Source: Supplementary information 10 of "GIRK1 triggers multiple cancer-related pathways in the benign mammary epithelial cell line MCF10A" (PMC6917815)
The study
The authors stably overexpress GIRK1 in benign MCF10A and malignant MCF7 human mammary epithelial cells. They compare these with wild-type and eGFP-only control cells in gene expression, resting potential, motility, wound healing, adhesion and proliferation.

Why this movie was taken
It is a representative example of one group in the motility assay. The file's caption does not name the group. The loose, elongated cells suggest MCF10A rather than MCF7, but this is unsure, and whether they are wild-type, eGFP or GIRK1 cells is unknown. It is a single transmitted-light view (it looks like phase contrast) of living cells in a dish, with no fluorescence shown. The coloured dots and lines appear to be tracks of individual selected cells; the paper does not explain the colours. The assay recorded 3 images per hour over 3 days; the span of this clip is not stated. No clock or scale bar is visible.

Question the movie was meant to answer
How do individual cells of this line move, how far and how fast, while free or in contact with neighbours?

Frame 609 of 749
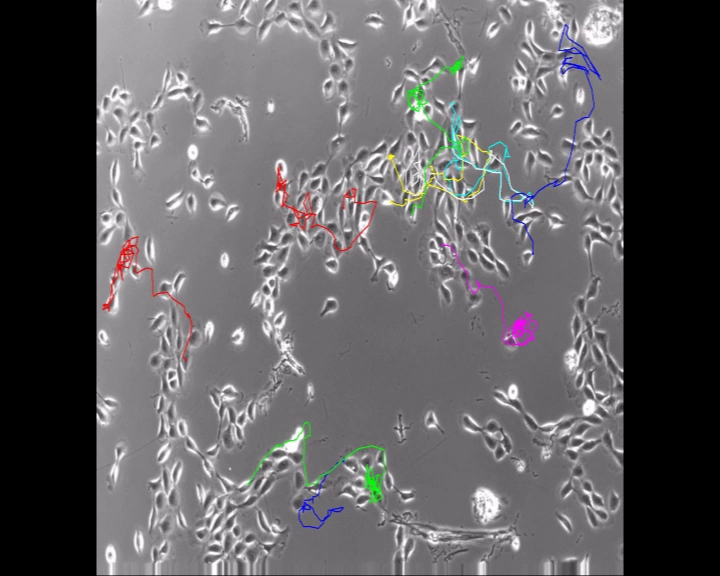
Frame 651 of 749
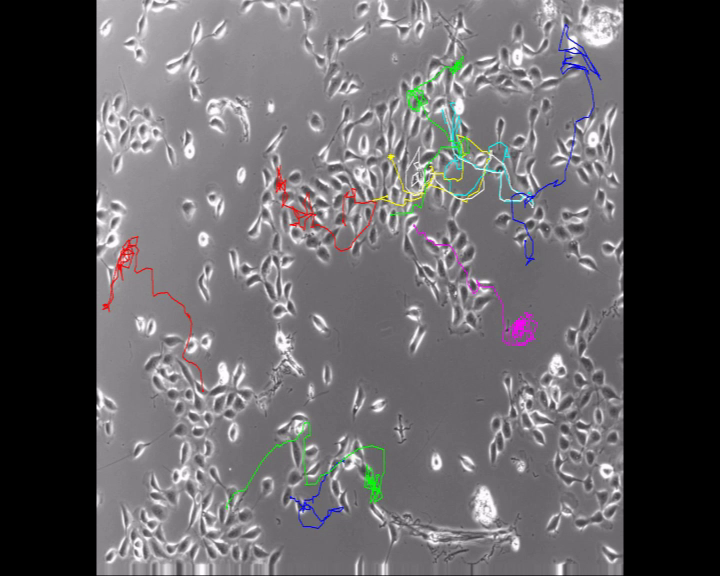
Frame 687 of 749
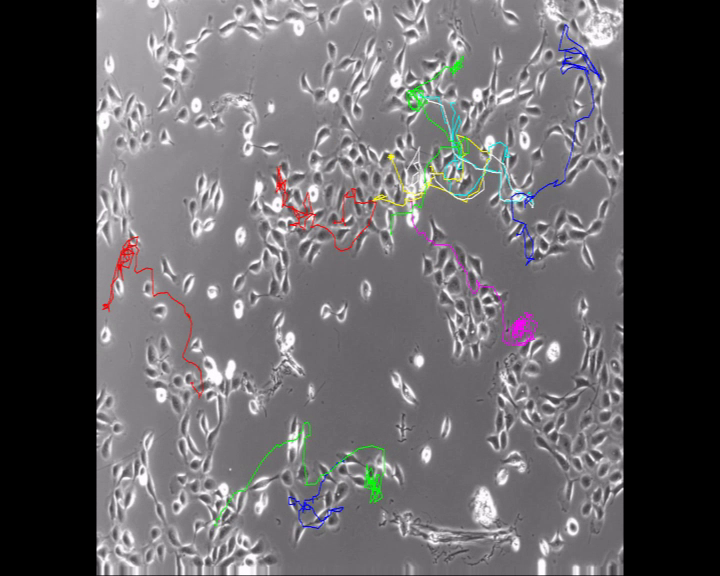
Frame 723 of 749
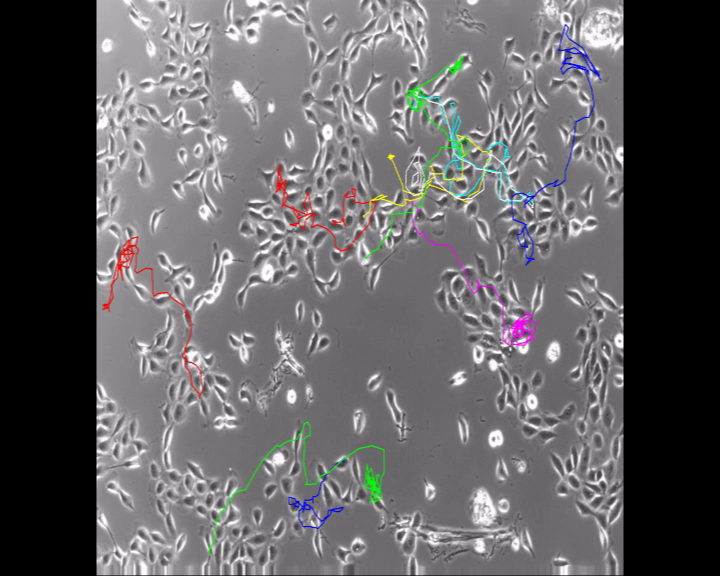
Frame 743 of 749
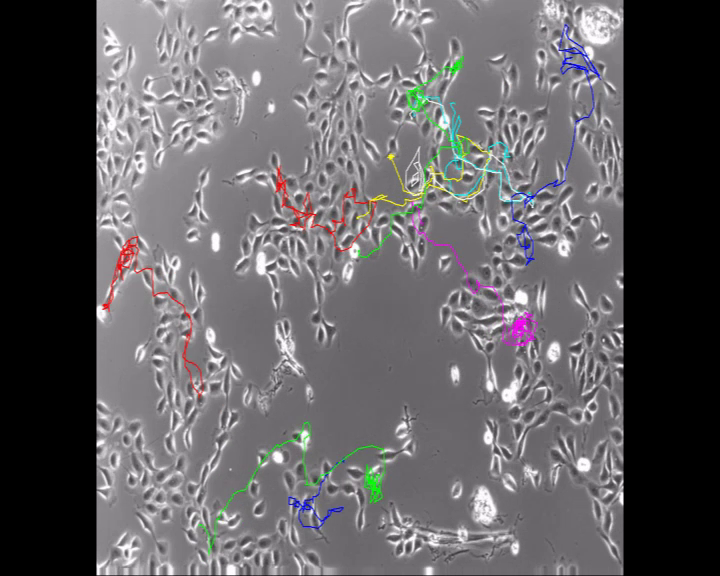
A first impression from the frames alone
A cohesive band of cells moves back down a marked cell's old route and settles on its former turning site. The marked cell left its turning site by about 446 and ran up toward the central cluster. From about 594 a file, later a broad packed band, extends the opposite way close to that track. It separates largely from the upper cluster by about 679-687 and by 721-743 covers the old turning site. The substrate just to its left stays largely empty. In other work migrating epithelial cells deposit matrix that biases later cells; here that would be guidance by a footprint long after it was laid. Inference only: companions left near the site, or plain expansion downhill in density, could give the same path.

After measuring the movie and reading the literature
Cell band runs beside, not along, old track
In one event, a group of cells spreads toward a spot that a marked cell had left, but it advances one to two cell lengths to the side of the old path and meets a second group there, so it does not show cells following that cell's trail.

The main test asked for, whether the band follows the old track more closely than control tracks, came out against the claim. Two others, lineage tracking of the band and staining or conditioning of the substrate, were not run or cannot be run here. Everything about the band rests on one event in one movie.

What is seen: a group of cells extends down and right, largely separates from the upper cluster and ends on a spot that a marked cell had circled and left. From frame 629 to 693 its axis is stable and its area rises by about four fifths; the spot is covered from 709.

What is not seen is a return along the route. I recovered the route from the frame in which each track pixel first appeared. In 14 of 15 images from 593 to 693 the front was 25-53 px from it, passing left of the turning site. A strip 30 px to the left, equally visited earlier, was full by 687, when the true route was 45% filled. A 30-degree rotation matched better in 8 of 9 images, with one tie. Against my reading, the general direction does agree, and the true route is fuller than copies displaced to the right; it ranks mid-field.

The history differs too. The marked cell joined a group already in place, its companion left down and left, and the turning site had two later visits. A second group rising from below reached the site's edge before the band covered it, and the two fused. The simplest account, which is inference, is a resident group spreading into a gap and merging with another. It does not explain why the ground to the left stayed largely empty.

A wider question is whether these cells prefer ground any cell has used. Matched for time, group, distance and density, visited pixels were refilled more often in 3 of 3 motility movies (odds ratios 1.9-4.3 at 10-20 images). Memoryless simulations gave 0.7-1.7, home-confined ones up to 1.8, memory 1.8-3.0. At 40 images one movie shows no clear effect. Near the band the evidence is mixed: mostly unvisited ground to the left stayed empty, but mostly visited ground to the right did too. Footprint memory is published for single MDCK cells (PMC8257581); cause here is untested.

The source paper's motility figures 4-7 plot single-cell motility and velocity only.

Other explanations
Rivals 2 and 3 could add to the main cause, so the figures do not sum to 100%.

1. Guidance by the marked cell's own footprint: about 5%. For: similar coarse direction. Against: a parallel strip 30 px away, equally visited before 579 (95% against 92%), filled first and completely; a rotated copy beats the leg in 8 of 9 images; others crossed the site in between.

2. Preference for ground any cell has visited, including residents' own earlier positions and the companion's path: about 40% as a contributor. For: 77% of the band's new ground at 687 (88-90% at 651-665) was visited by 579, against 59% of all free ground in the box; the mostly unvisited box to the left (23% visited) was 7% filled. Local odds ratio 3.8, not matched by group. Whole-field, matched for time, nearest group, distance and density: 3.1 (2.3-3.4) at 10 images. Memoryless simulations gave 0.7-1.7, memory simulations 1.8-3.0. Against: the box right of the leg was 85% visited but 24% filled; below y=325 only 52-54% of the ground covered at 679-687 had been visited; home-confined walkers without memory reach 1.8.

3. Attraction to or pulling by the lower group: about 20%. For: they fuse at 693-709. Against: until about 687 the front points down, left of that group.

4. Companions left on the route making the whole band: about 10%. One companion appears to join the residents by 465-473. Lineage was not tracked, so this is not excluded.

5. Artefact: under 3%. Fixed debris marks stay in place and repeated images are removed.

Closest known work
PMC8257581 (opened at keyword passages) is the nearest: single MDCK cells on fibronectin patterns leave long-lived footprints containing fibronectin and laminin and repolarise toward visited ground; conditioned substrates increase persistence, with few oscillations left. Same: re-entry of visited ground over long times. Differs: isolated cells with substrate tests there; here unlabelled groups and no substrate test. It anticipates collective effects. Left as new: at most the group-level statistic in three motility movies, not the band.
PMC3341393 (abstract only): keratinocytes deposit laminin-332 in specific patterns.
PMC10431708 (abstract only): fibroblast-deposited tracks guide cancer cells.
No paper on MCF10A bands following earlier tracks was found, but the search covers titles and abstracts only.

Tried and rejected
A first texture mask was too broad and was replaced; it would have favoured the first reader. A check returned no output and was rerun at half resolution. The first whole-field odds ratio (2.9) was not matched by group, so a stricter version was used. First simulations had far more visited ground than the movie; slower, confined and memory versions were added, with 2 runs each. Removing small objects and flickering pixels, or eroding history, left the 10- and 20-image effects (1.9-4.3) but at 40 images gave 1.15-1.17 in one movie and 1.6 with eroded history in another. Wrong-movie history gave 0.8-1.5. Not done: cell-by-cell tracking of the band, which the first reader proposed; cells move about a cell length between images. All 40 calls are used.

